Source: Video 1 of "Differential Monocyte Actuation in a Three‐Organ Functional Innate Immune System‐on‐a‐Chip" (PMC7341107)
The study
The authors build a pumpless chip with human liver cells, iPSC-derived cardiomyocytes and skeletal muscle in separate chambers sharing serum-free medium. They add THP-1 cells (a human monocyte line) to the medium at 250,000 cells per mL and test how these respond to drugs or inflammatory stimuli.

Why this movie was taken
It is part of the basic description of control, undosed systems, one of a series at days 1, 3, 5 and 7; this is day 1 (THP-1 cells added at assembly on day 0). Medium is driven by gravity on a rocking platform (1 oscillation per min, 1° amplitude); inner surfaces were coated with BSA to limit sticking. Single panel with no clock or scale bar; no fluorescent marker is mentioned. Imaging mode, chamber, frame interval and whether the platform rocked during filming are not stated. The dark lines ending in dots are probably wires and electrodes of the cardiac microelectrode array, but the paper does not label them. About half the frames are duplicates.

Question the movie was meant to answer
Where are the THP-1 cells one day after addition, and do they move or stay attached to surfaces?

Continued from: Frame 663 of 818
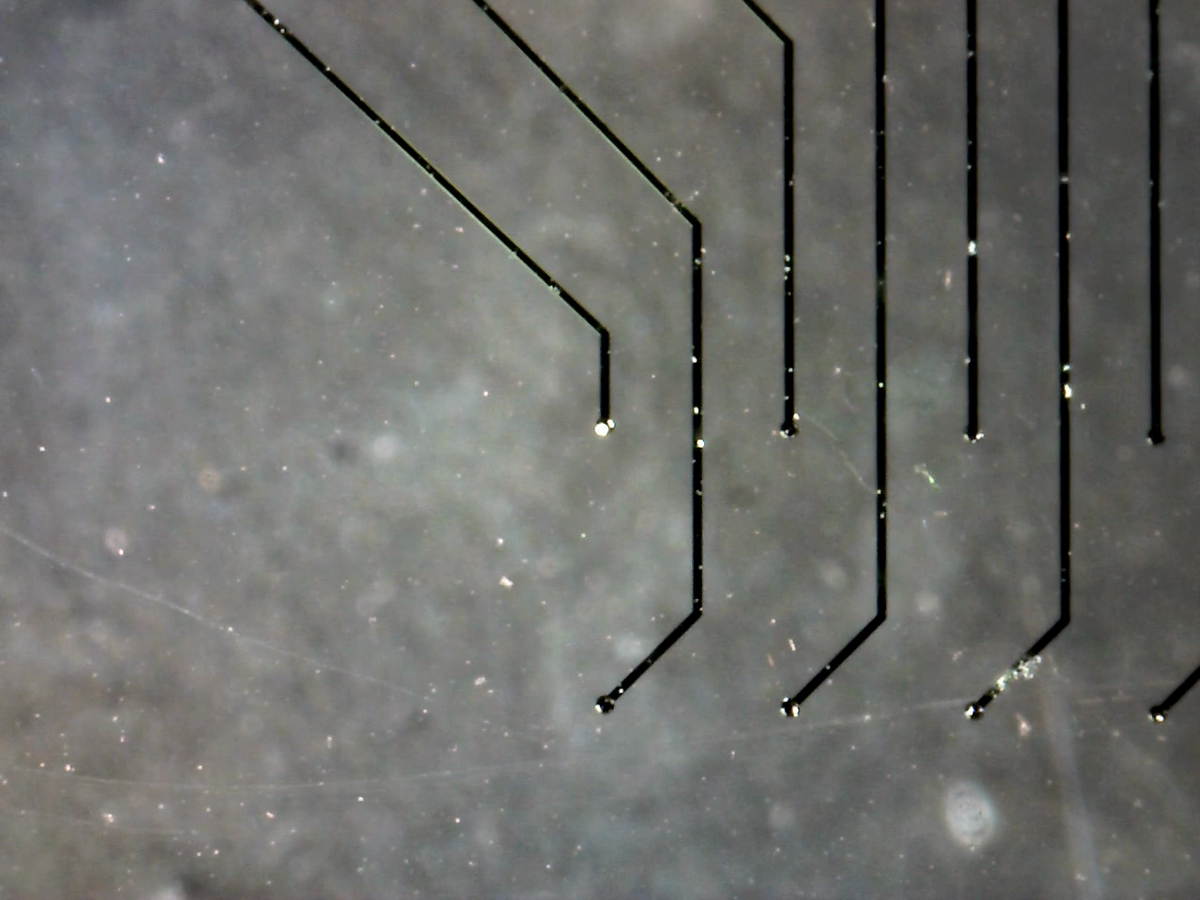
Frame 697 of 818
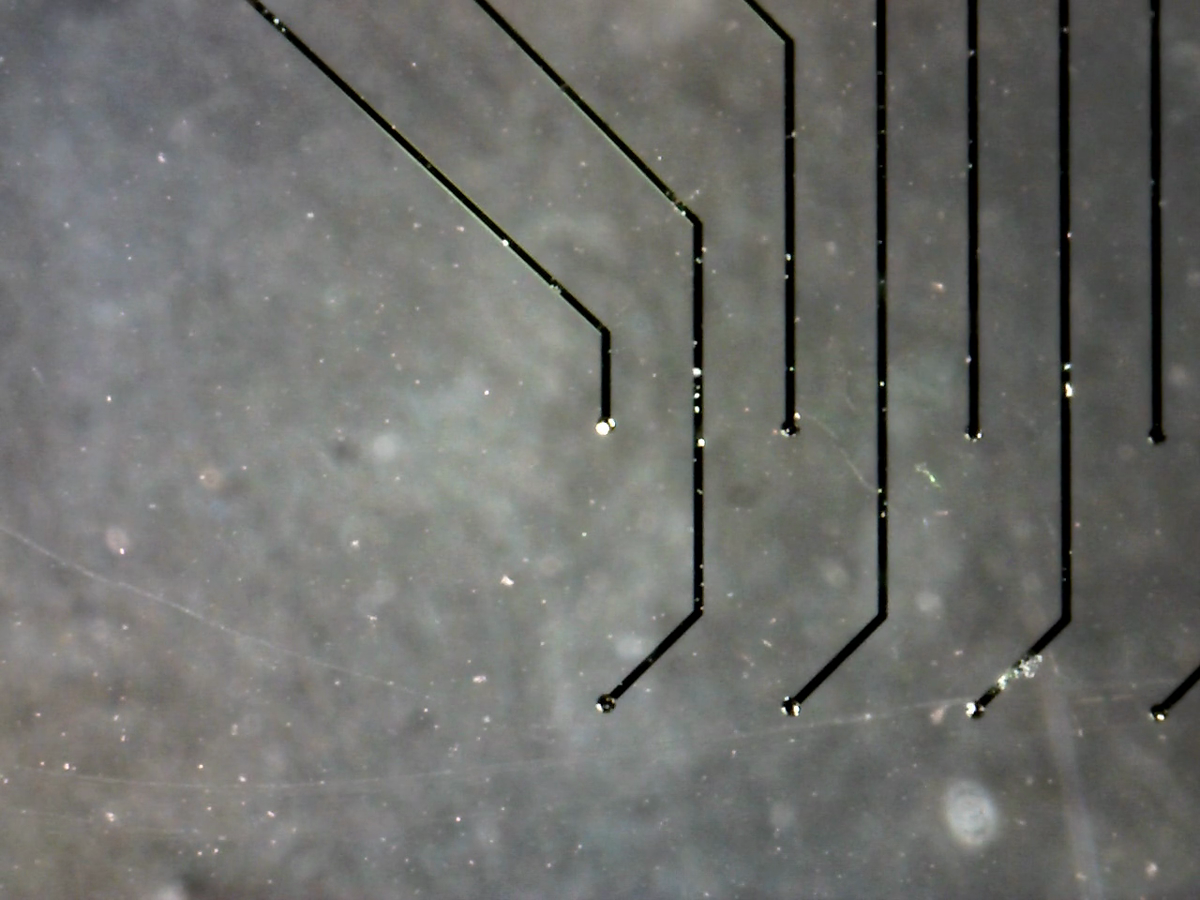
The outward current builds, and the pale particle, a possible THP-1 cluster or debris, drifts on without sticking. From below the clump it moves to the electrode tip, passes over or very close to it, and continues onto open floor beyond. Neither clump nor electrode captures it, which supports passive transport. The bright spot two wires away probably reaches the next wire within one sample, much farther than this particle moves in that time, so speed may vary with depth.

The body between two wires completes its swing. It stands elongated and bright, nearly across the flow, for several samples, then tips over between about frames 685 and 691 and lies short and bright, pointing outward. It did the same, in alternate directions, after each earlier reversal, and never drifted off. One end is therefore probably fixed to the floor while the current pushes the rest downstream; active spreading and retraction would not be expected to follow the flow. This lagging turn also shows that a reversal must gain strength before it moves such a body.

New particles lie on the second bent wire and first diagonal wire at the end, too recent to judge. The clump and bright floor particle remain fixed.

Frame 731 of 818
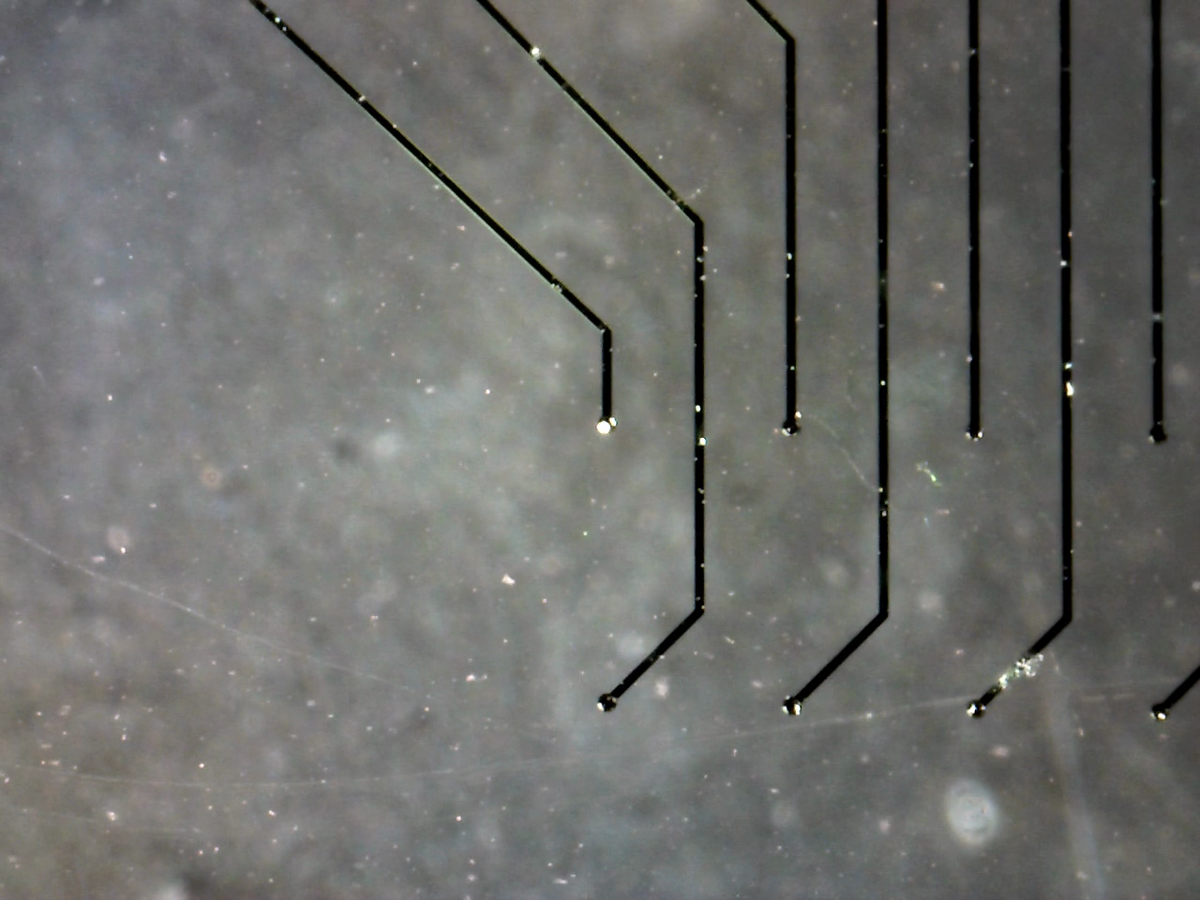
The renewed outward current is now fully under way, and the medium carries the pale particle, a possible THP-1 cluster or debris, back across the electrode row that it crossed earlier in the opposite direction. It advances at every sample, covers about one and a half electrode spacings, and goes farther in the second half of the interval than in the first, as do the particles around it. It passes over or very close to the next electrode tip and continues onto open floor, still compact. This return trip strengthens the case for oscillating flow and against crawling or lasting adhesion.

Smaller particles use the wires only briefly: one holds its place on an angled segment for two samples while the pale particle keeps moving, then disappears. The brightest recent arrival on the second bent wire is also gone at the next sample, whereas its fixed neighbours remain. The wire-bound clump and bright floor particle hold through the renewed flow, which favours attachment only if that flow is strong enough to lift settled cells.

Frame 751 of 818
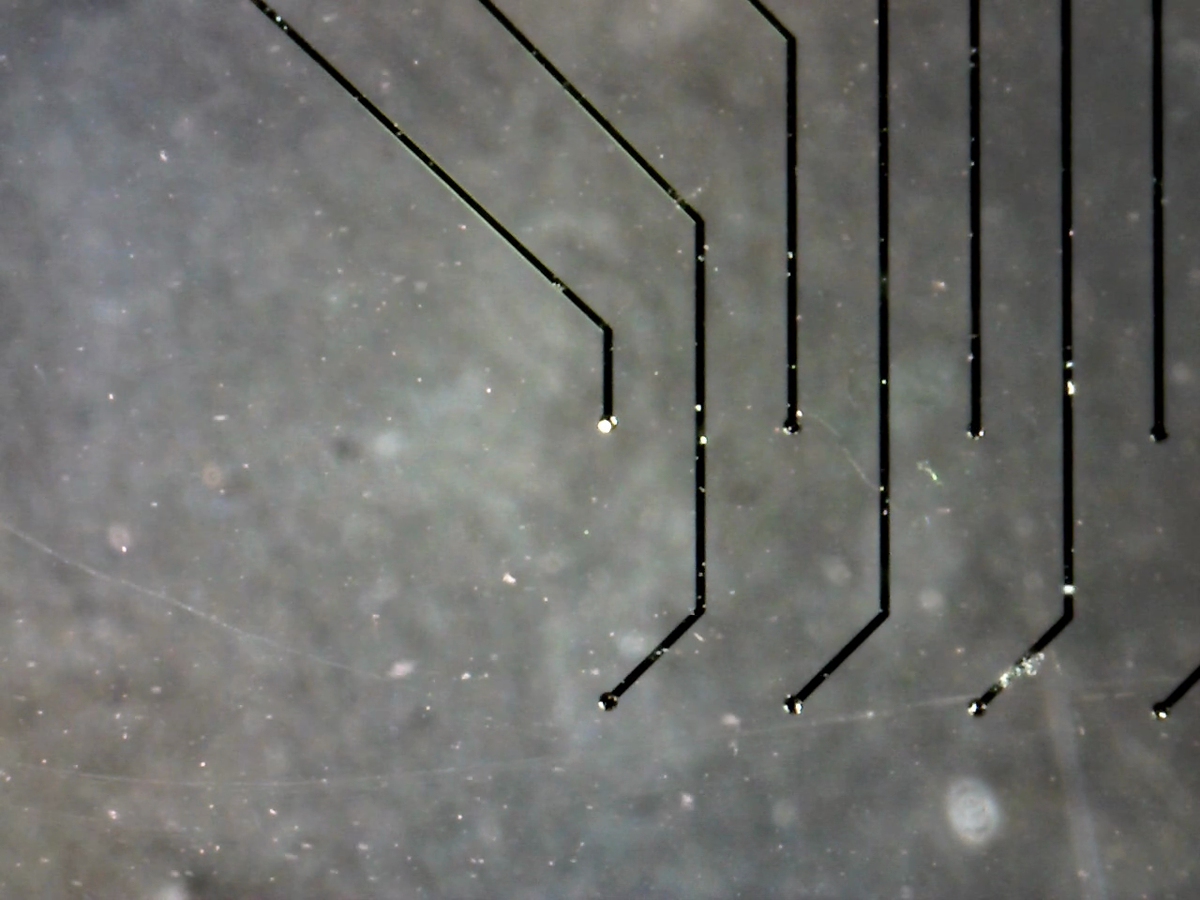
The reversed medium flow is probably now near its stronger phase, because it carries several pale particles, possible THP-1 clusters or debris, along the same heading at once. The one followed since its turnaround passes over the angled wire segment just short of its electrode, then crosses open floor toward the side where the first aggregates left. It covers nearly as much ground as in the whole previous, longer interval and does not pause at the wire. At least two other pale particles drift roughly parallel below the electrodes, and all stay compact. Several bodies sharing a heading argues for a current rather than individual crawling, and strengthens the oscillating-flow reading.

Wire contacts remain brief: the bright spot on the second diagonal wire is gone, while a new one near the bend of the clump-bearing wire is too recent to judge. The clump and bright floor particle still do not move as this faster traffic passes, modestly favouring attachment, although near-floor flow may be too weak to lift settled cells.

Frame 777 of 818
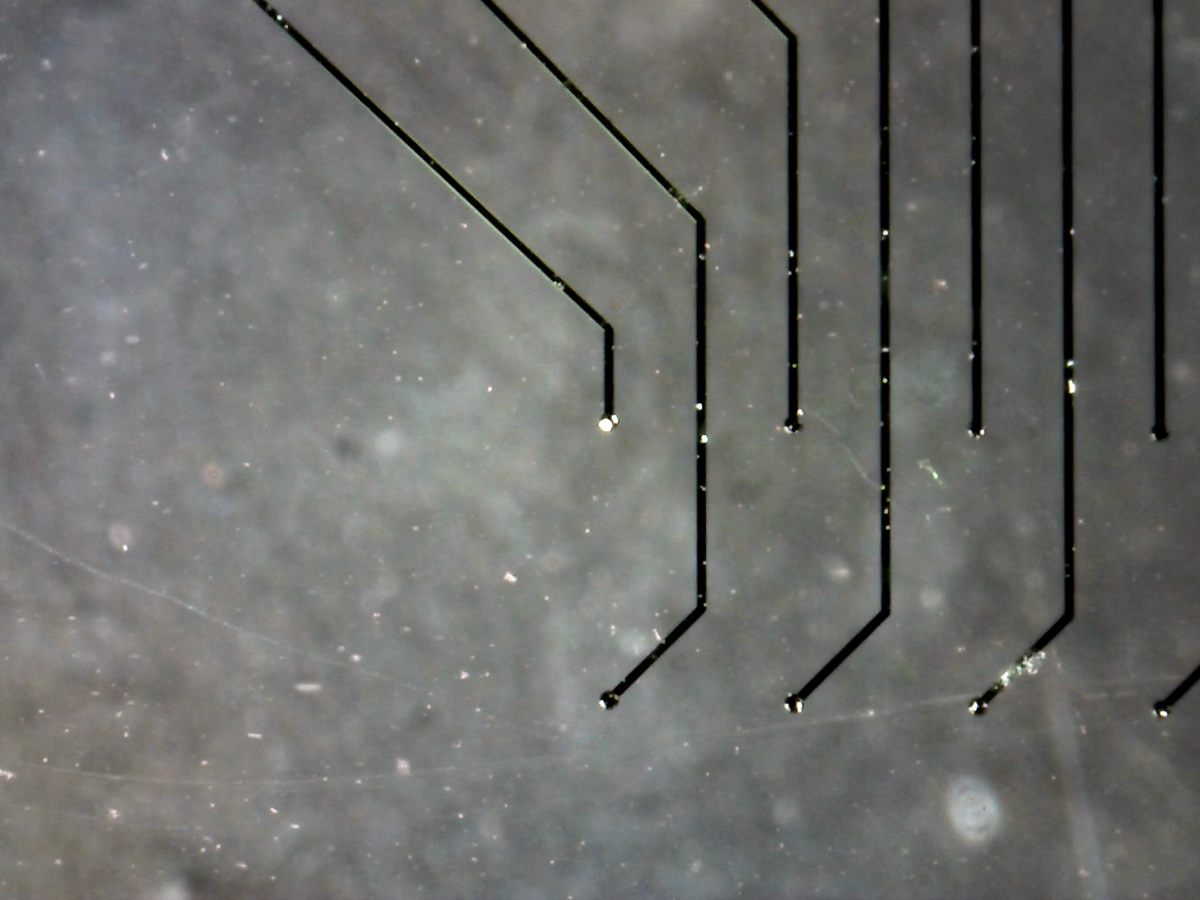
The medium is in the strongest part of its outward flow. The pale particle followed since its turnaround, a possible THP-1 cluster or debris, crosses the remaining open floor at a nearly even pace and leaves the imaged area without slowing. It crossed the electrodes both ways without lasting attachment.

Two others follow on almost parallel headings. The elongated one, probably the particle that approached the first lower electrode at the start, moves about as fast, whereas an irregular one nearer the foot of the field advances more slowly. Different heights above the floor would give this spread, although size or brief floor contact could too.

On the first lower electrode's angled wire, two bright rods cross steadily at about a third of the typical speed around them. They are very probably the pair that crossed this wire inward half a cycle ago, returning together with the same spacing and still changing angle. Sliding or rolling in slow fluid at the floor fits this; lasting adhesion does not. The spot near the bend of the clump-bearing wire is gone by the next sample, so it was passing. The clump and bright floor particle remain fixed, without clear spreading.

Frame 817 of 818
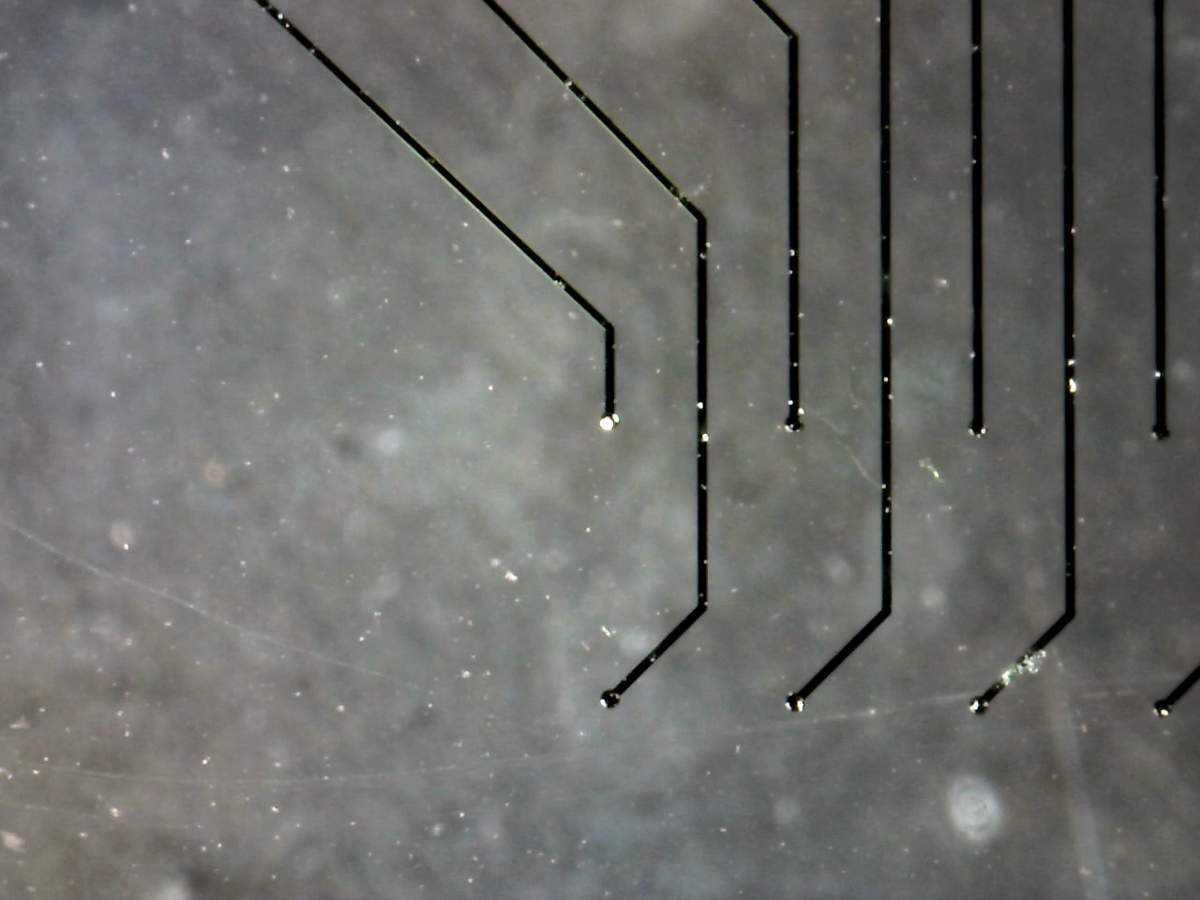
The outward current is past its peak and weakening as the movie ends, but it still carries suspended material out of view. The elongated particle leaves first. The irregular one, a possible THP-1 cluster or debris, and a smaller particle higher on the floor follow on nearly parallel paths. Their steps lengthen and shorten together until late, so that unevenness probably reflects duplicated frames. The irregular particle then almost stalls near frames 807 to 812 and changes outline while its neighbour advances. It moves on afterward, so tumbling with brief floor contact is more likely than attachment.

A bright spot at the bend of the second diagonal wire clears by the next sample. The wire-bound clump and bright floor particle still hold, and the two anchored bodies keep the outward positions they took after the reversal.

If the mobile particles are largely THP-1 cells, part of the population remains suspended at day 1 and moves only as the medium does, without clear spreading. A second fraction is held: some bodies swing from one fixed point with each reversal, and many more never move. Whether these are THP-1 cells, other cells, debris or surface marks remains unconfirmed.

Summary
The chip's organ chambers share one medium, so suspended THP-1 monocytes can travel between tissues if flow keeps carrying them and surfaces do not capture them. Without markers, the mobile particles are only probably THP-1 cells or small clusters. Frame intervals are unknown, so times are frame numbers.

The medium oscillates. Moving particles across the field drift inward over the electrodes until about frame 38, outward until 338, inward until 606, then outward to the end. Speed peaks near 198, 462 and 762. The electrode image shifts smoothly on the same cycle of about 570 frames, and the flow follows its motion with a lag of roughly 40 frames; the day 3 movie shows a similar shift. This strongly suggests that the platform rocked during filming. Pale aggregates ride out and back, and one held by an electrode breaks free near 183 at the flow peak. Other bodies stay at one site but swing downstream after each reversal. A bright floor particle and a wire-bound clump never move, and no spreading was clearly seen.

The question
The movie answers this partly. At day 1 there are mobile and held fractions. About 80 to 105 moving bodies can be followed at once. At most times 99 to 100% share one heading and they reverse together, so they are carried and not crawling. Contacts with wires and electrodes are mostly brief; the longest followed hold (about 64 to 183) ended in release. About 340 sharp spots stay fixed through all flow phases, but these include wire and surface marks. About 50 spots change with flow direction, and 28 paired ones lie downstream, with chip position matched, as bodies tethered at one point would. Real attachment therefore occurs, although the attached bodies may be debris. Cell identity, the attached proportion of THP-1 cells and other chambers remain unresolved.

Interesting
1. The typical particle moves about eight wire spacings outward and nearly the same distance back, so transport here is mostly to and fro. Net exchange between organs may depend on mixing and on differences between the two strokes. Confidence is high for the oscillation and low for exchange between organs. Follow labelled cells over many cycles with tilt and time stamps, and sample every chamber.

2. At peak flow, speeds span about fourfold, and a pair of rods crosses a wire at a third of the typical speed, then returns over it half a cycle later (463 to 777). Bodies near the floor probably travel less per cycle. Confidence is moderate, since size or rubbing could also slow them. Track labelled cells in three dimensions alongside beads of known size.

3. Tethered bodies turn over only after a reversal has gained strength (117, 373 and 685 for one of them), and the electrode-held particle left at the flow peak. Adhesion of different strengths is likely; that any are monocytes is a guess. Label THP-1 cells before addition, add a viability dye, stain for CD14 and CD11b, raise the flow in steps to test detachment, and compare with chips lacking THP-1.

